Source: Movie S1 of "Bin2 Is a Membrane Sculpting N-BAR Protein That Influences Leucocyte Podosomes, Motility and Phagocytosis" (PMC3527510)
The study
Bin2 is a leucocyte-enriched protein with a predicted N-BAR domain, a type of domain that can bind membranes, and a C-terminal tail. The authors study its structure, its location in living cells, and what changing its level does to cell adhesion, migration and phagocytosis.

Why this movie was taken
It is part of a set comparing where different versions of Bin2 go in rat mast cells (RBL-2H3 line). Endogenous Bin2 was silenced with siRNA, and the cell transiently expresses rat Bin2 tagged with EGFP from a construct altered so that the siRNA does not target it. From the file order and caption this is taken to be the full-length protein; a separate movie shows the N-BAR domain alone. Green is Bin2-EGFP, the only channel; there is no actin or membrane marker. Single panel, live spinning-disk imaging with a 60x lens, one frame per second, 311 frames (about 5 min), played at 10 frames per second. No clock or scale bar is visible in the frames supplied.

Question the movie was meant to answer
Where in the cell is Bin2-EGFP, and how does its distribution change over time?

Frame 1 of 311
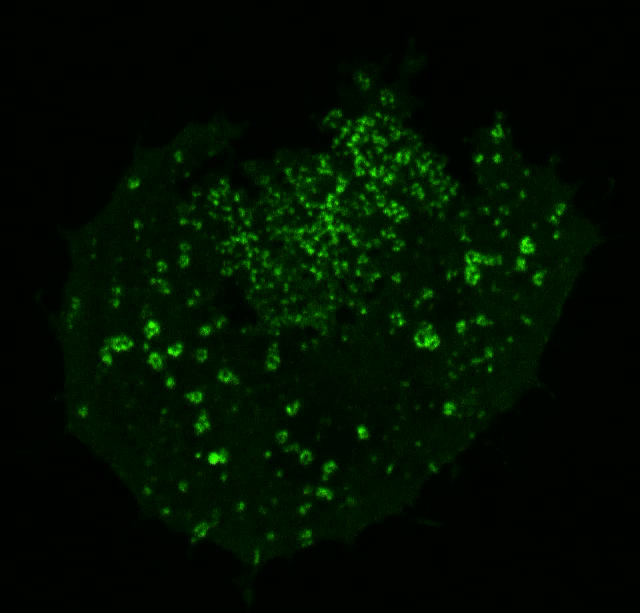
A single RBL-2H3 mast cell lies flat and well spread on the glass, and the experiment asks where full-length Bin2 settles in it and how long it stays there. N-BAR domains dimerise into curved modules that bind and bend membrane, so a protein carrying one can shuttle between the cytosol and curved or remodelling membrane. Silencing the endogenous protein leaves the tagged copy as the main Bin2 in the cell, though transient expression may exceed the normal level.

Here Bin2 is strongly concentrated at discrete sites, over a weak diffuse pool that fills the cell out to its spiky margin and is probably cytosolic. Many sites are small rings with a dim centre, single or joined into rosettes, scattered across the spread periphery. Smaller, crowded spots and rings fill one broad region extending to the cell edge. Bin2 does not form a continuous line along the plasma membrane, so it is selecting particular structures.

Rings of this kind would suit podosomes, adhesions in which an actin core is surrounded by adaptor proteins. In fibroblasts the membrane around a podosome core invaginates and recruits the related N-BAR protein BIN1 [PMC7070051], so a ring of Bin2 there is plausible. Without an actin marker, Bin2-coated vesicles, granules or macropinosomes remain possible. Lifetime and movement should help: podosomes assemble and dissolve largely in place, whereas vesicles tend to travel.

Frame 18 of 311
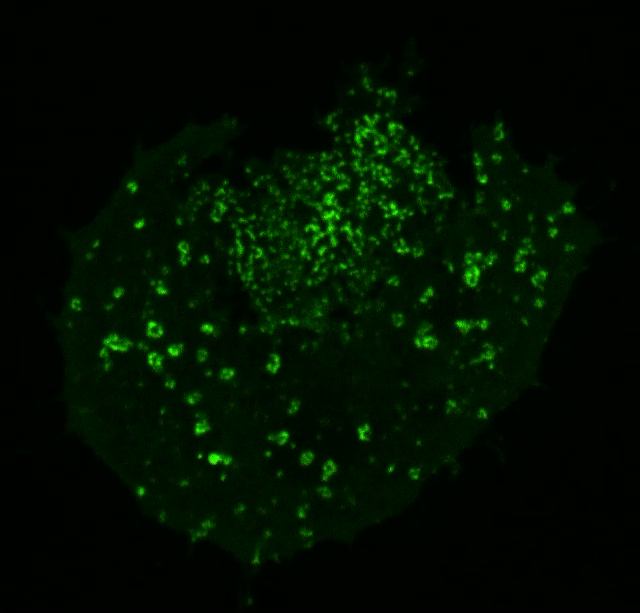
Bin2 remodels its sites locally while most peripheral sites stay put. Over these 17 seconds, many isolated rings keep their position and dim centre, but their outlines change, as expected if Bin2 is gained and lost around a fixed structure. The large rosette beside the crowded region loses lobes and shrinks, a bright cluster near the cell margin breaks into smaller spots, and a small edge site disappears. Elsewhere, faint sites brighten or close into rings, including a new one near the margin. Gains and losses at neighbouring sites suggest independent local control, not a cell-wide signal.

Anchored rings that change in place weaken the case for transported vesicles and suit podosomes. Slow macropinosomes, or structures leaving the focal plane, could still look similar. The crowded region rearranges more, so individual spots there are hard to follow and some may be mobile membranes. The cell outline barely moves, so this turnover does not depend on obvious spreading or retraction.

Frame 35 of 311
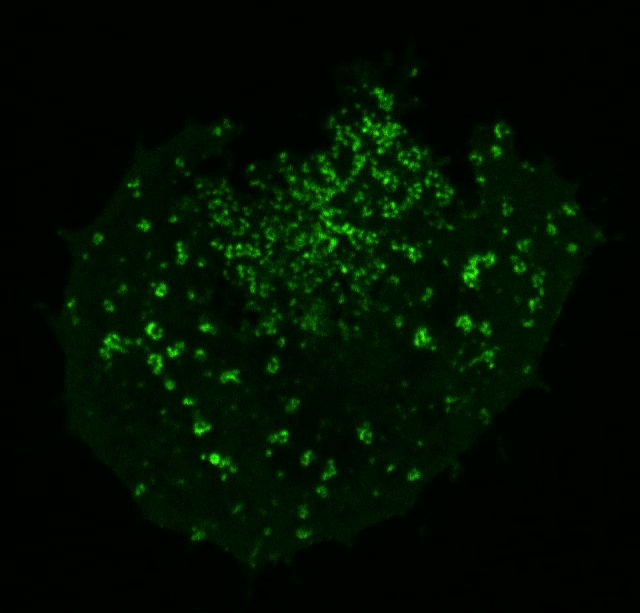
Bin2 now reorganises fastest inside the crowded region, where the fine spots regroup within seconds while most peripheral sites hold position. The bright branched cluster at its centre loses its upper part, and in roughly the last six seconds Bin2 spots line up into a beaded chain running from there toward the protruding lobe. The chain could mark Bin2 along a membrane fold or tubule, as N-BAR domains can support, or simply neighbouring spots falling into line. On the region's side away from the lobe, fine spots give way to a soft haze, either because Bin2 disperses or because those membranes leave focus.

In the periphery, turnover stays local. A bar-shaped cluster resolves into two separate sites, the large rosette extends an arm to its neighbour, and some isolated sites fade as others brighten, including new ones at the margin. Splitting and linking in place still suits podosomes, though membrane fission or fusion could look alike. One compact, very bright spot barely changes and may be a different structure, such as an aggregate.

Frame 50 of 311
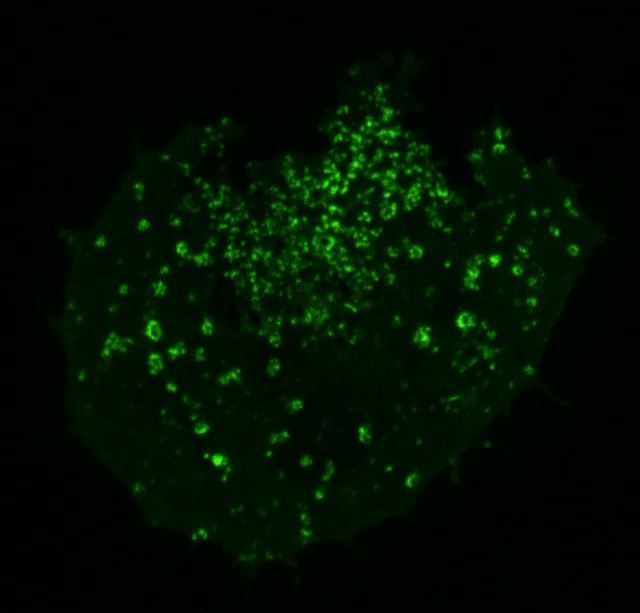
Bin2 is gathering into cleaner, closed rings at several established sites while its connected arrays come apart. An irregular cluster beside the crowded region becomes a single round ring, a neighbour of the large rosette opens into a wider ring with a clear dim centre, and an elongated peripheral site rounds up into a ring. These changes take several seconds and happen nearly in place, which suits Bin2 redistributing around a local core, as at a podosome, though a swelling vesicle coated with Bin2 could look similar.

In the crowded region, the beaded chain breaks into separate spots within about eight seconds, so it was probably a passing alignment or a short-lived membrane fold, not a stable tubule. A ring emerges near its former base, showing that rings also form among the fine spots. The large rosette dims and loses its arm, and some sites toward the nearby margin break into smaller spots, so assembly and loss still run side by side without obvious change in cell spreading.

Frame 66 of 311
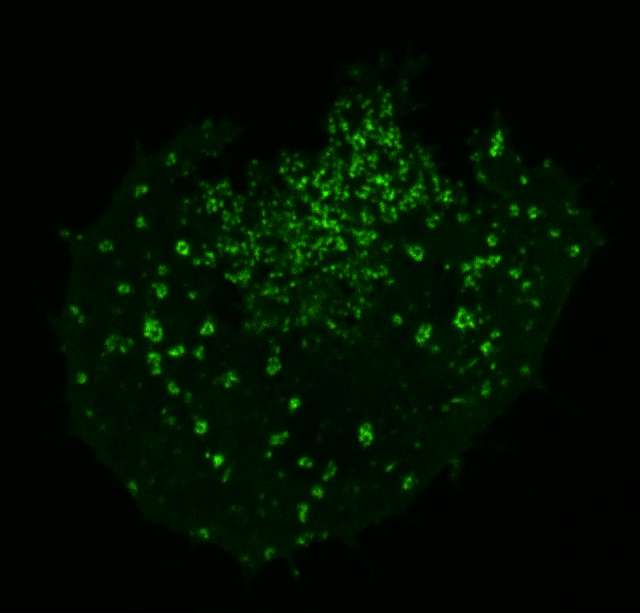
Bin2 keeps assemblies of different stability. Isolated peripheral rings persist while their coats are remodelled, whereas rings among the fine spots are short-lived. The ring that had emerged in the crowded region breaks up within a few seconds into a row of irregular spots, so forming a ring does not by itself make a site stable.

Outside that region, Bin2 redistributes around anchored centres. The smooth ring beside the crowded region becomes a lobed rosette over about ten seconds with its dim centre intact, while a nearby irregular cluster opens into an elongated ring. This suits patchy recruitment around a podosome core, though budding from a vesicle could look similar. Small rings also appear near one margin as spots fade along another, still without obvious spreading.

Bin2 also forms two short, straight rods among sparse spots near the flank margin. They hold their place and direction, and one now stands free of the site it was joined to earlier. Too isolated to be chance alignments of crowded spots, they may be Bin2-coated membrane tubules or folds.

The very bright compact spot becomes smaller and slightly dimmer, so my earlier suggestion of an inert aggregate looks weaker, though it may be leaving focus.

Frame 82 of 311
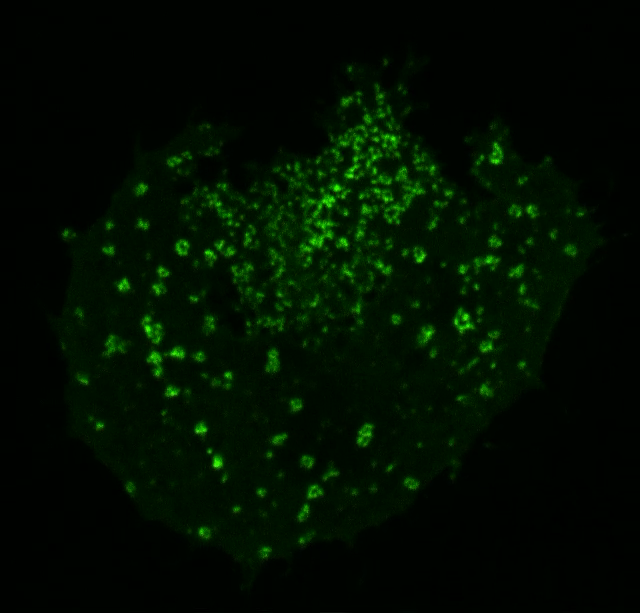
Bin2 keeps rebuilding its coats around anchored sites while new rings form at the border of the crowded region. There, loose spots next to a persistent ring condense into two more rings within about ten seconds. In the periphery, a compact site opens into a ring with a dim centre, another develops into a pair of rings, and one site fades to a haze. The large triangular rosette holds its place and its dim centre throughout, which again favours recruitment around a fixed core such as a podosome over travelling vesicles.

In the crowded region, Bin2 spots again line up into a diagonal band toward the lobe, then separate within seconds. The recurrence hints at membrane folds or ruffles that form repeatedly, though chance alignment of dense spots remains possible. The haze there resolves back into spots in places, so part of it was probably membrane moving in and out of focus.

The very bright compact spot persists, so its earlier dimming was not the start of disassembly.

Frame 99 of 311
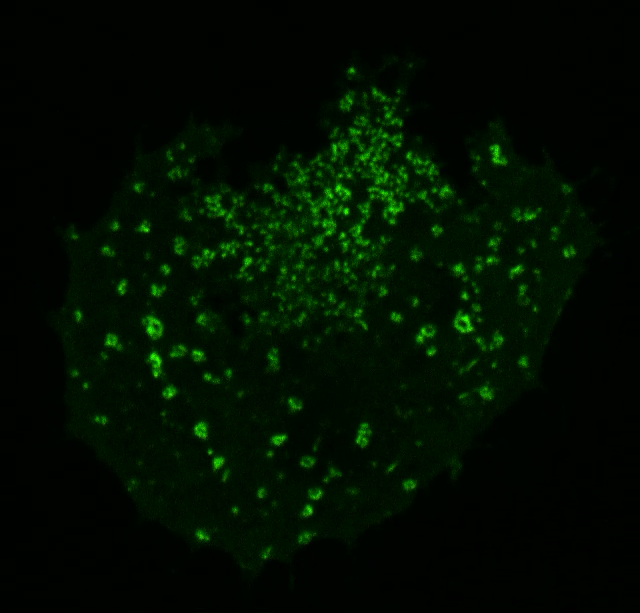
Bin2 tightens into larger, closed rings at two anchored sites while neighbouring coats thin out. On one flank, an irregular elongated cluster opens within about ten seconds into a broad ring with a clear dim centre. On the other, the triangular rosette rounds into a smoother ring around the same centre. Since the large ring bordering the crowded region instead dims to a faint trace, gain and loss still appear locally controlled. Lobed clusters and smooth rings now look like interchangeable states of one structure, perhaps as Bin2 fills gaps around a podosome core, though fusing or swelling vesicles could look similar.

In the crowded region, the bright central band persists for about ten seconds, then separates into finer spots. Spots along the region's inner border become sparser, by disassembly, movement or loss of focus. The very bright compact spot again dims and becomes more irregular, further weakening the aggregate idea. The cell stays spread, with only small changes at its margin.

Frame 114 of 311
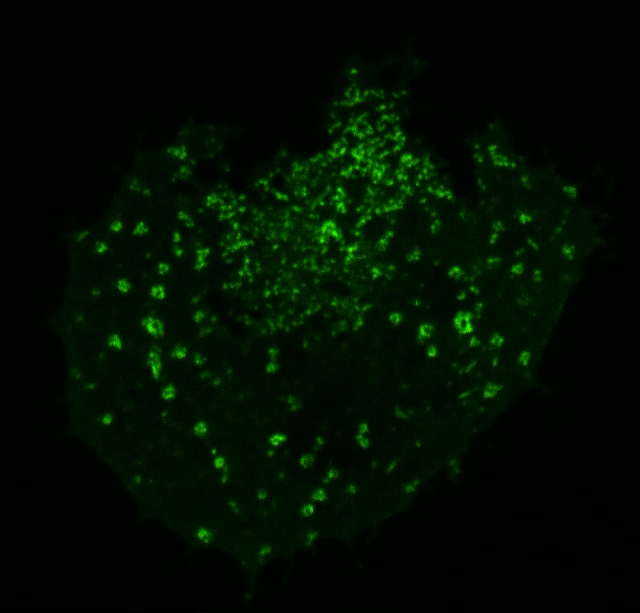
Bin2 is linking up within the crowded region, most clearly in the protruding lobe, where separate spots become short curved chains. From about frame 107 some border an open ring with a dark centre, still recognisable seven seconds later. Bin2 may be outlining a membrane cup, a fold or a cleared patch of cortex, though chance alignment remains possible. At the region's centre, spots gather into a compact cluster that persists for several seconds while its outline changes. A thin rod near the region's free edge, by contrast, appears and largely breaks up within the interval.

In the sparse periphery, Bin2 builds more durable rods. One takes shape at the margin by about frame 105, another emerges on the opposite flank by about frame 107, and both remain at the end of the interval, as do the older rods near the flank margin. Far from other spots, these are more likely coated tubules or folds than chance alignments.

Ring coats are both lost and tightened. An elongated site below the region separates into two spots, a ring on one flank splits into two pieces, and a nearby site toward the cell middle fades. Other sites round up in place, and the rosette keeps its centre. This continued anchoring favours podosome-like recruitment, whereas the lobe's linked arrays suggest a more fluid membrane or cortical network. The cell remains spread.

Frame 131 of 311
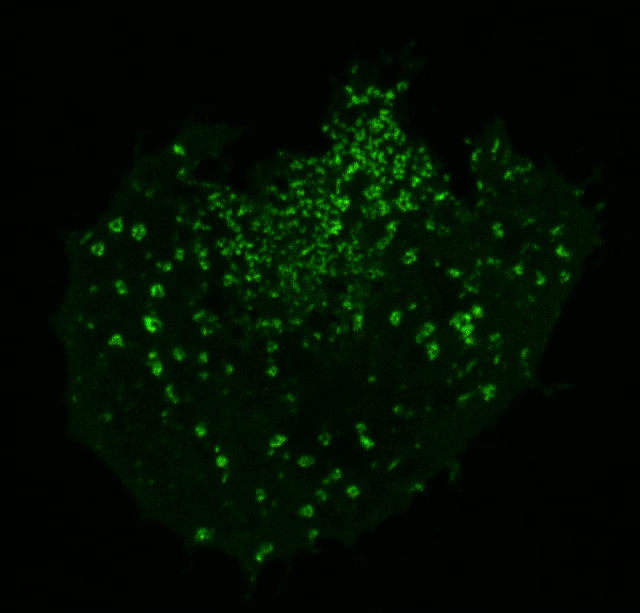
Bin2 is condensing into small rosettes where the crowded region meets the protruding lobe, while its looser arrays there come apart. The lobe's linked chains last until about frame 125, then separate into spots, and the open ring I noted is no longer distinct, so it was probably a passing membrane fold or cup, or chance alignment. The compact central cluster also loosens. By frame 131, several lobed clusters, some with dim centres, stand at the lobe's base, perhaps new podosome-like sites, though clustered vesicles could look the same. Toward the cell middle, fine spots thin out, through disassembly or loss of focus.

In the periphery, Bin2 rebuilds anchored coats in opposite directions. A compact site on one flank widens into a lobed ring with a dim centre, while the triangular rosette loses its single-ring form and becomes a group of adjoining lobes. A nearly smooth ring shrinks to an elongated remnant, and a site near the margin fades as a faint ring appears elsewhere. Without obvious spreading, this still favours local recruitment and release.

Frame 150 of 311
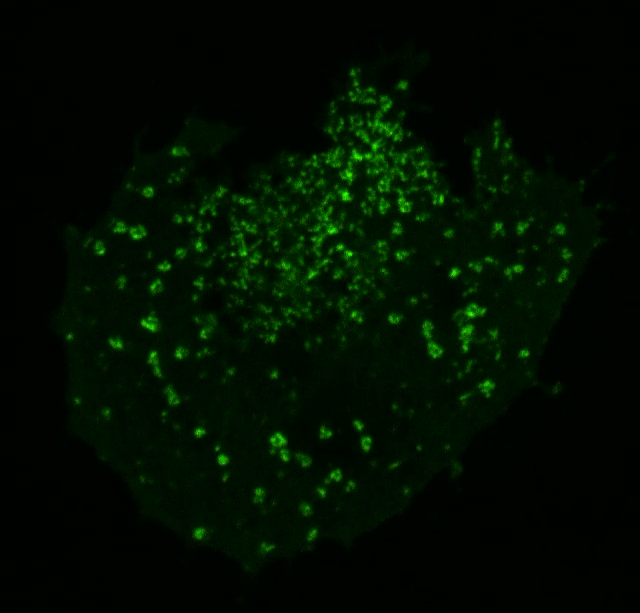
Bin2 briefly lines up into thin, straight elements in the crowded region, while the rosettes at the lobe's base break down into smaller units. From about frame 141, two rods meet in a V on the region's flank away from the lobe, and one is still recognisable at frame 150. This outlasts most earlier alignments and makes a membrane tubule or fold more plausible, since N-BAR proteins can tubulate membranes, especially when overexpressed. Short diagonal chains also appear near the region's centre.

The lobe-base rosettes hold until about frame 137, then resolve into spots and small rings, so most were not the lasting podosome-like sites I suggested.

In the periphery, an irregular site becomes a clear ring beside a smaller neighbour, and a faint site near the margin strengthens. The triangular rosette stretches and splits into an upper and a lower part as other sites fade. The cell stays spread, so Bin2 turnover remains local.

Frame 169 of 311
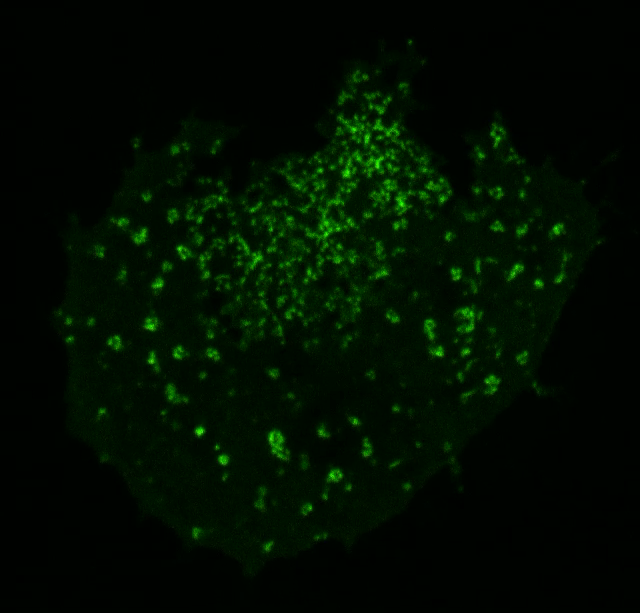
Bin2 keeps some linear arrays in the crowded region for many seconds while swapping their members. On the flank away from the lobe, the remaining rod broadens by about frame 159, then gives way to a diagonal line that joins neighbouring spots into a branched array by frame 169. Bin2 may be repeatedly coating a changing membrane fold or cortical network there; a single rigid tubule looks less likely. At the region's centre, spots gather into a branched cluster around frame 159 that is still recognisable ten seconds later, longer than most earlier alignments.

In the periphery, Bin2 links a ring and its smaller neighbour into one elongated double coat by about frame 163, while an adjacent site fades. In the smaller protrusion beside the lobe, rows of spots condense into a ring, and new spots appear at the opposite margin. The linked sites barely move, so local recruitment around neighbouring podosome-like cores is plausible, though vesicle fusion could look similar.

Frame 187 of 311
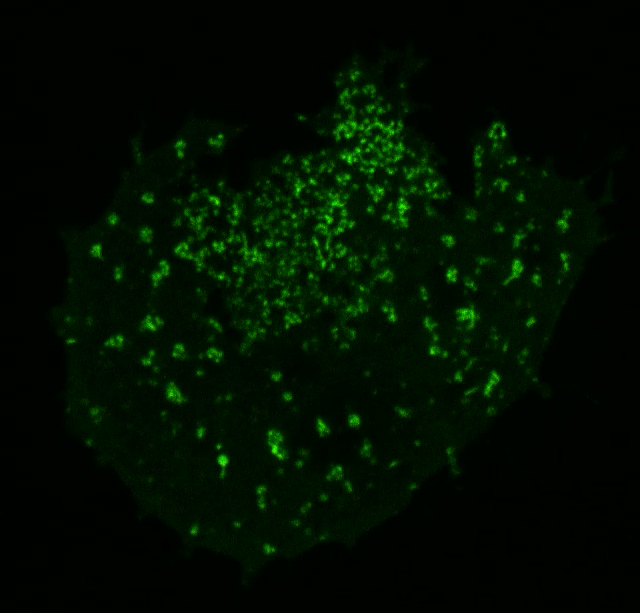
Bin2 is forming short linear extensions both in the crowded region and at anchored peripheral sites. The branched cluster at the region's centre contracts into a compact knot by about frame 175, puts out a stem around frame 178, and by frames 184–187 gives way to two roughly parallel rods. The diagonal array on the flank away from the lobe meanwhile breaks into spots. In the lobe, separate spots join into a fine mesh of curved chains, much as they did earlier, so that arrangement recurs there.

In the periphery, one ring-like site draws out a tail and another lengthens into a bar. The very bright compact spot also gains a tail: a short rod that already lay beside it is joined to it by about frame 187. Bin2 on membrane tubules extending from these sites would explain the first two, whereas the third looks more like two existing structures coming into contact. The elongated double coat stays in place, a small site below the crowded region fills into a compact ring, and the smaller protrusion's tip ring becomes clearer. Recruitment thus remains local while the cell stays spread.

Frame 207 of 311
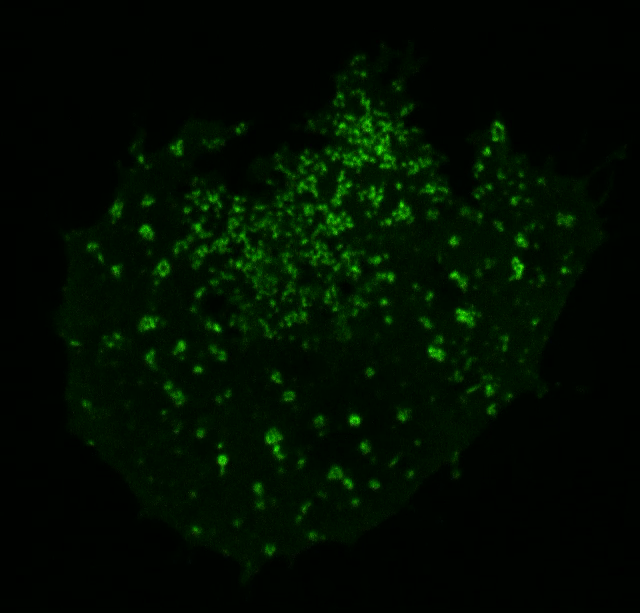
Bin2 is withdrawing from most of the linear extensions I described and gathering back into compact coats. The two parallel rods in the crowded region lose definition within a few seconds as spots gather into a column toward the lobe. By frame 207 the column is a short chain above a separate cluster, so the rods were transient. The lobe's open mesh also becomes a denser group of spots. At the region's border away from the lobe, a short rod visible at frame 188 condenses into a bright compact spot by about frame 195, perhaps a tubule rounding up into a vesicle.

In the periphery, one ring-like site loses its tail and the bar shrinks, while the very bright compact spot keeps its tail and the isolated rods near the flank margin stay in place. The short-lived extensions could be retracting or severed membrane tubules, or simply neighbouring coats separating; the persistent tail suggests a more stable connection. Elsewhere, a two-lobed cluster closes into a clear ring by about frame 204, and the double coat resolves into a ring and a smaller neighbour almost in place. That separation favours adjacent podosome-like cores over permanent vesicle fusion, though fission remains possible.

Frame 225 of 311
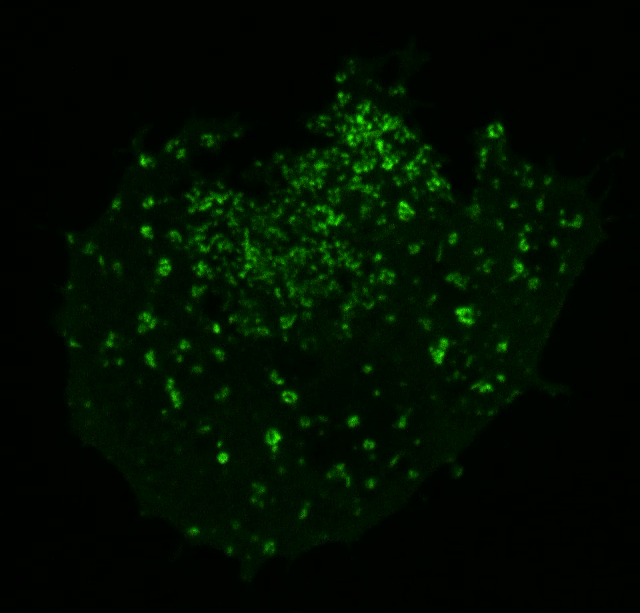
Bin2 is reopening compact coats into hollow ones at anchored sites. At the lobe's base, a lobed cluster compacts by about frame 216, then opens into a triangular ring. Another cluster on the same flank and a compact site below the crowded region also gain clear dim centres. Opening almost in place suits Bin2 redistributing around a podosome core, although a swelling vesicle could look alike. Meanwhile, one peripheral ring loosens into an open arc.

The very bright compact spot loses its tail by about frame 213, so my suggestion of a stable connection was premature. The two rods near the flank margin also go by about frame 221, one fading and the other merging with an adjacent site, after well over two minutes. As they disappear, a new thin rod emerges between the crowded region and the flank by about frame 210 and is clear by frame 225, so Bin2 keeps renewing linear structures where chance alignment is unlikely and a membrane tubule or fold is plausible. In the crowded region, the central cluster lasts until about frame 222 before loosening, while an upright rod forms on the flank away from the lobe by frames 222–225.

A thin projection becomes visible at one margin, filled mainly by faint, diffuse Bin2, while the rest of the cell stays spread.

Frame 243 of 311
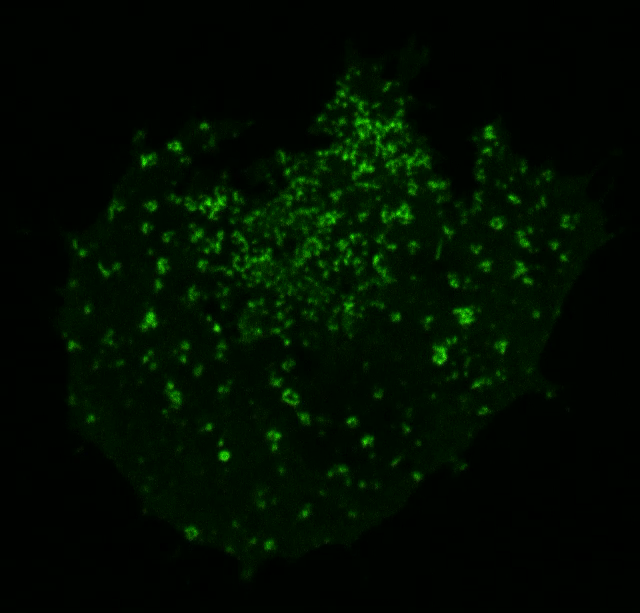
Bin2 maintains one linear structure while dismantling another, so its rods differ in stability. In the crowded region, the upright rod persists until about frame 237, bending slightly, then becomes a curved, beaded chain. The thin rod between the region and the flank stays recognisable and nearly in place for all 18 seconds. That persistence in a sparse area makes a Bin2-coated tubule or membrane fold more plausible than chance alignment, though the movie has no membrane marker to test this.

At anchored sites, Bin2 again switches between hollow and lobed coats. The triangular ring at the lobe's base holds until about frame 231, then becomes a lobed cluster linked to neighbouring spots. On the flank, one ring becomes lobed while its neighbour closes into a ring, and a margin site also opens a dim centre. These opposite changes still favour local exchange around podosome-like cores.

The thin, faint marginal projections largely disappear, through retraction or loss of focus, while the cell body stays spread.

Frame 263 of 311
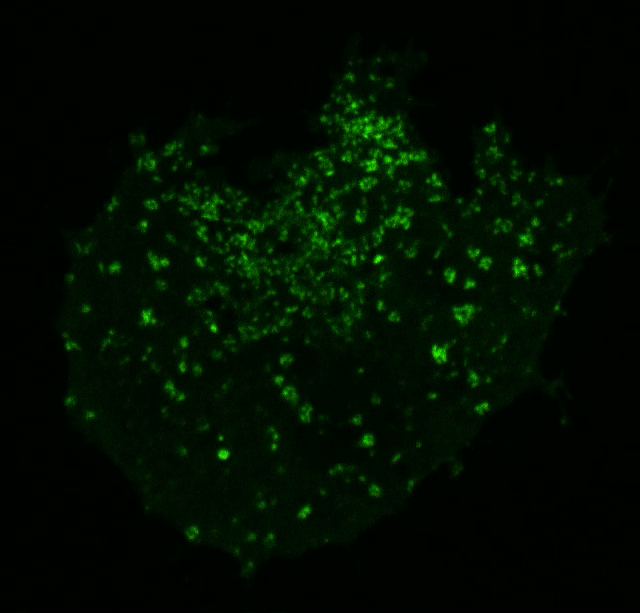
Bin2 is concentrating into one compact spot as its linear arrays break up, and small patches of the crowded region are being cleared. The curved chain left by the upright rod fragments into short clusters by about frame 254. At the region's opposite border, near the flank, a small spot already present brightens by about frame 247 while a faint chain trailing from it shrinks away. Bin2 from a retracting tubule or fold may have been drawn into that spot, though a simple gain from the cytosol would look the same.

The thin rod by the flank shortens by about a quarter after frame 252 but is still present at frame 263. Beside it a small site stretches into a second short rod, and the two meet at an angle, so linear assembly and loss go on side by side. A dark gap among the fine spots opens from about frame 242 and is deepest after frame 255, perhaps where an organelle or vacuole excludes Bin2, or where membrane leaves focus.

Anchored sites again exchange open and filled coats: two clear rings fill in, one on the flank and one below the crowded region, while a lobed flank cluster opens into a triangle. These opposite changes still favour local control. A faint, thin projection also lengthens from the margin without general spreading.

